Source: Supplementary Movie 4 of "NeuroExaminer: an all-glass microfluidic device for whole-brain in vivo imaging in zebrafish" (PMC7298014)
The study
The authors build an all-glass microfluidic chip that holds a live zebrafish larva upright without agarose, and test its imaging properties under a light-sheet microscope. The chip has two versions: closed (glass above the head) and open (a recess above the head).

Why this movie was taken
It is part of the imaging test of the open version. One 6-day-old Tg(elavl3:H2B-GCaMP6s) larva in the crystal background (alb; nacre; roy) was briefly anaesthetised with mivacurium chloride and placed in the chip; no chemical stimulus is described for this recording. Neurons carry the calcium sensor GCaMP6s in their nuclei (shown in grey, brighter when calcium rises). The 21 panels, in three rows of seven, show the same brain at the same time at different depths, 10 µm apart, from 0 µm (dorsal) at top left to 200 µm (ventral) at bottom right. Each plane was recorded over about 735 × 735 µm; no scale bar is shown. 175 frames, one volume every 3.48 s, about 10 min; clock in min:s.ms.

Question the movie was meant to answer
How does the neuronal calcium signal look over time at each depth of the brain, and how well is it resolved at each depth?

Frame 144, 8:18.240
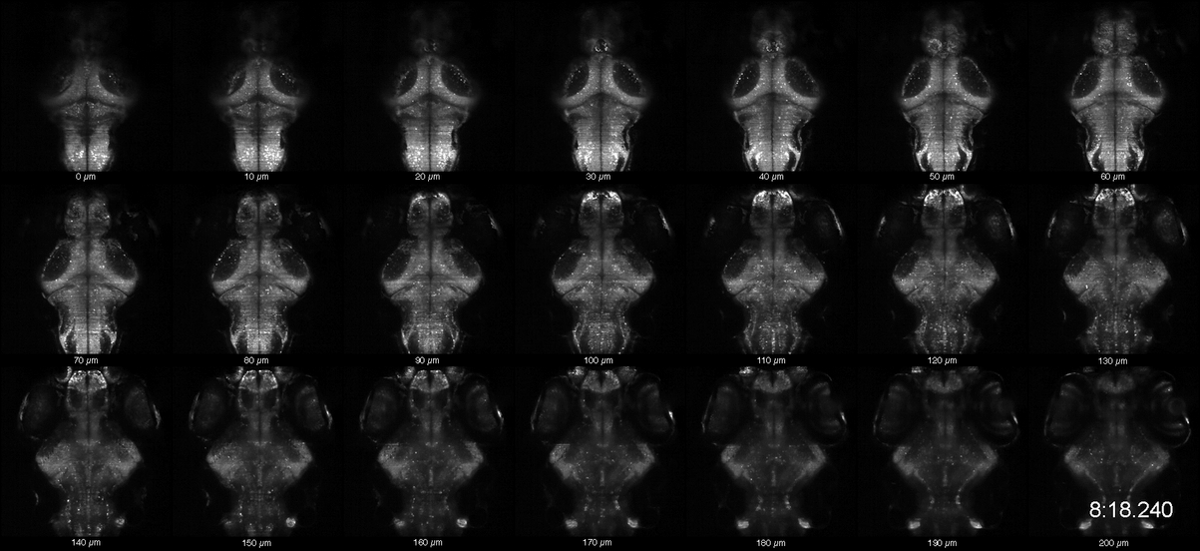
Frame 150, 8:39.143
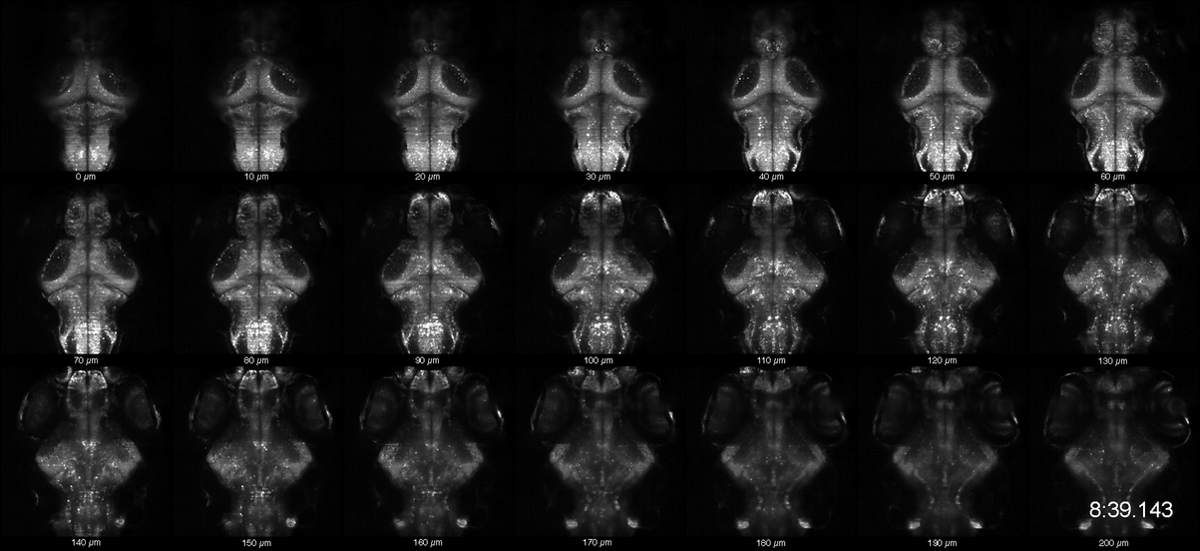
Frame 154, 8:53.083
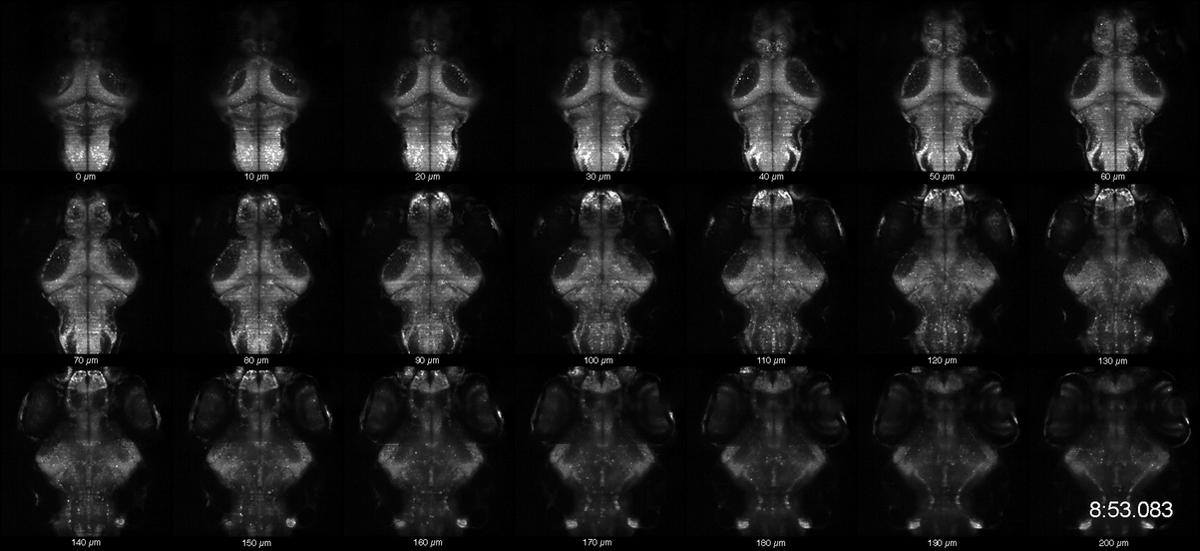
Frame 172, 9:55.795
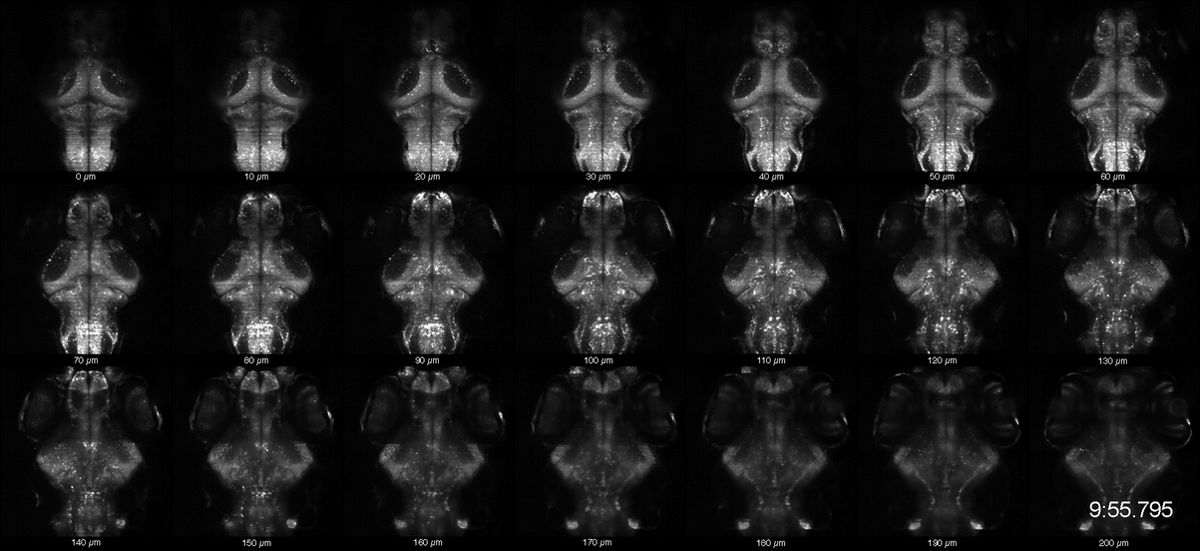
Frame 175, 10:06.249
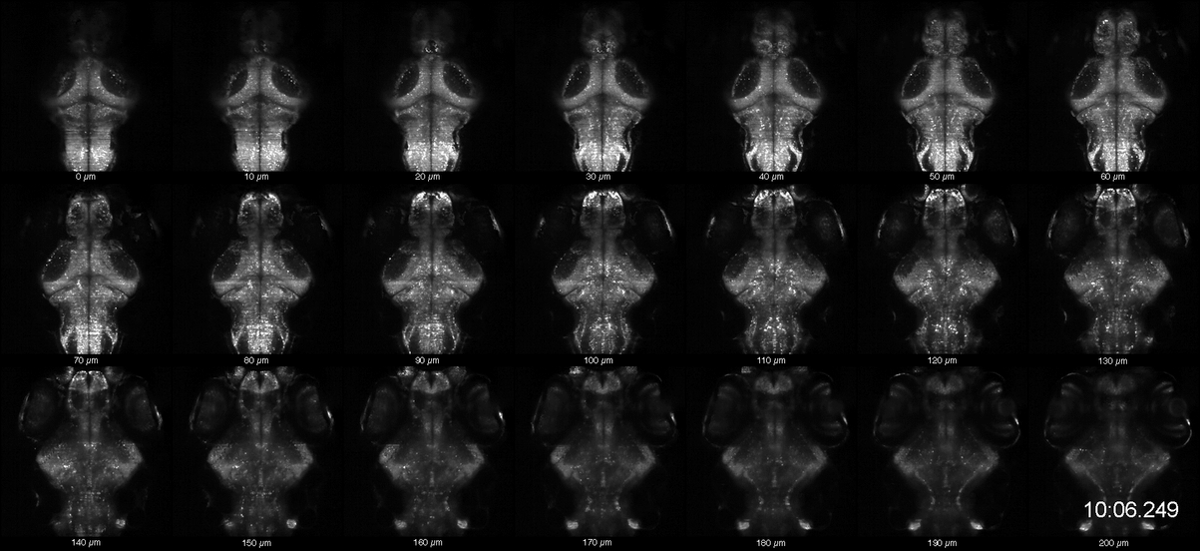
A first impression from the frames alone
One bout recruits the hindbrain, mainly on one side, almost without the midbrain. Seen: at 9:10 the caudal hindbrain jumps by about 30% and the anterior groups by 24% within one volume, but the midbrain clusters gain only about 5%. One side of the hindbrain gains about 1.6 times as much as the other, and the brain then shifts about 3 µm, more in deep than in shallow planes. The neighbouring bouts at 8:42 and 9:59 recruit the midbrain strongly. Inference: there are at least two bout types, perhaps a turn or struggle command arising in the hindbrain and a bilateral bout with midbrain drive. This separates two parts of what otherwise looks like a single network.

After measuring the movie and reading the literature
One-sided hindbrain event nearly spares the midbrain
In a resting zebrafish larva, one of four large brain bursts lit up the hindbrain, more on one side, while hardly touching a midbrain cluster that the other three strongly activated; this resembles the known split between steering and swim-vigour circuits, but no tail movement was recorded.

Larval zebrafish swim in bouts whose descending commands are spread over midbrain tegmentum and hindbrain. The question was whether the 9:10 event in this unstimulated larva recruits the hindbrain, mainly on one side, almost without the midbrain. What movement it drove cannot be tested: the tail was not recorded and the cells are not labelled.

The observation holds, in 1 of 4 large events in this fish. After registering each depth, hindbrain rose by 29.8% on the image right and 17.1% on the left, while the midline cluster between the tectal lobes rose by 5.9%. Bouts at 8:39 and 9:56 raised all three by about 27-32%. Among nucleus-like peaks, 25% of 105 midbrain peaks responded, against 79% and 71% in those bouts; the midbrain/hindbrain ratio was 0.25 (0.16-0.35) against 1.29 and 1.35, and right/left 1.74 (1.49-2.04) against 1.00 and 1.04. The projection shows it by eye. Comparison within the same planes removes scan timing; a one-pixel shift gives at most 2% and a plane error moves both sides alike. A smaller event at frame 138 raised midbrain fully, so this is not simply a weak bout. The sideways shift follows the jump and also occurs at another bout.

The wider claim needs narrowing. Most hindbrain peaks active at 9:10 were also active at 8:39 (78% left, 85% right), so the populations overlap. In the closed-chip fish, 1 of 10 events is likewise midbrain-poor (0.12) and stronger on the other image side, and across its events midbrain share falls as the bias grows. The open fish does not show that gradient: two mildly right-biased events keep full midbrain share, and the right-biased increment at 9:59 includes midbrain. One strong event per fish cannot decide between two bout types and graded mixing.

Separable components are already known. The nearest paper describes speed modules rich in nMLF cells and lateralised direction modules, with lateralisation growing as vigour falls. Dunn et al. found direction tuning mostly in ipsilateral hindbrain and amplitude tuning in the nMLF, and ipsilateral steering cells are mapped in r2-r7. A turn attempt is the likeliest reading, by inference; a struggle remains possible.

The source paper neither reports nor plots the event: Fig. 2 shows the open fish at 2:50 and 5:44 and traces from another fish. I score it a real event and a new case of a known organisation, with cause and cell types untested.

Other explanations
1. Struggle rather than turn (about 25%). For: a confined fish, strong hindbrain signal, brain shift after it. Against: a shift also occurs with 138-139, which does recruit midbrain, so the shift is not diagnostic. Not testable without the tail.
2. Weak bout with midbrain below threshold (about 5%). For: mean hindbrain rise at 159 is lower than at 150 (about 23% against 29%). Against: the smaller event at 138 (L +15.5, R +17.6%) raised midbrain by 19.1%.
3. Motion, roll or focus artefact (under 2%). Against: shift and plane controls, tectum only about 2% each side, sharp nuclei in the projection.
4. Uneven illumination (under 2%). Against: neighbouring bouts R/L about 1.0; baseline L/R 81/76 grey levels.
5. Volume timing or slow sensor (under 2%). Against: same planes, no later midbrain rise.
6. Residual midbrain calcium hiding a rise (under 3%). Against: from 158 alone the jump is mid +6.1, L +15.7, R +25.6%.
The remainder is a motor or non-motor state not named here.

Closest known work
Nearest: PMC7618495 (opened, passages): reticulospinal activity is modular; symmetric speed/vigour modules ar1-3, abundant in nMLF, and lateralised direction modules ar4/5 combine; lateralisation rises as vigour falls from F1 to T2. Same: lateral hindbrain and symmetric midbrain components vary separately. Differs: tail tracking and identified cells. Left as new: only an example of a strong spontaneous event with midbrain share about a fifth of that in neighbouring bouts, in a pan-neuronal recording.
PMC4841782 (opened, passages): light-sheet during fictive spontaneous swimming; direction tuning mostly ipsilateral hindbrain (ARTR, Rh4-6, inferior olive); nMLF follows swim amplitude, not direction. Differs: motor nerves recorded, struggles excluded; a strong hindbrain event with near-silent midbrain not singled out in passages read.
PMC10545542 (opened, passages): turns recruit ipsilateral V2a cells in r2-r6 and r7; MLR stimulation drives forward swimming without nMLF. Differs: V2a cells, stimulation.
PMC3752323 (opened, passages): hindbrain vSPNs turn forward swims into turns, direction-specific and graded. Differs: targeted cells only.
PMC6134141 (not opened, seen): hindbrain mapping during tail movement.

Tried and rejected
- Projection-based counts with a wide midbrain box (y 320-440) went against the reading: 23% of midbrain peaks active at 159 but mean jump 13.4 grey levels, and active hindbrain 43% L, 38% R (mean jump 22.0, 28.1). The box reaches towards the hindbrain and depths overlap, so per-plane panels were used.
- Separate networks: not supported; 78-85% of active hindbrain peaks shared with 150.
- Discrete bout classes: undecided. Open fish has a gap, closed fish a gradient.
- 9:59 second volume as a repeat: not a clean one, it recruits midbrain (mid/HB 1.45).
- Small event at frame 11 (R/L 2.22, mid/HB 0.47) is suggestive only, rises of 2-7%.
- Closed fish laterality depends on the measure: all 10 events are R/L below 1 by peaks, but several are near or above 1 by ROI. Frame 65 is left-biased in both.
- Closed frame 84 rejected as a case: CI -0.28 to 0.55.
- Motion, plane change, saturation, scan phase rejected.
- Frame-difference peak at 111-112 was not a bout (mid -0.6, HB about 0%).
- Movie 9: right-biased in all 12 listed frames, may be optical; no midbrain planes.
- First registration call failed, redone. Peak selection without frame 159 and shifted midlines were not run.

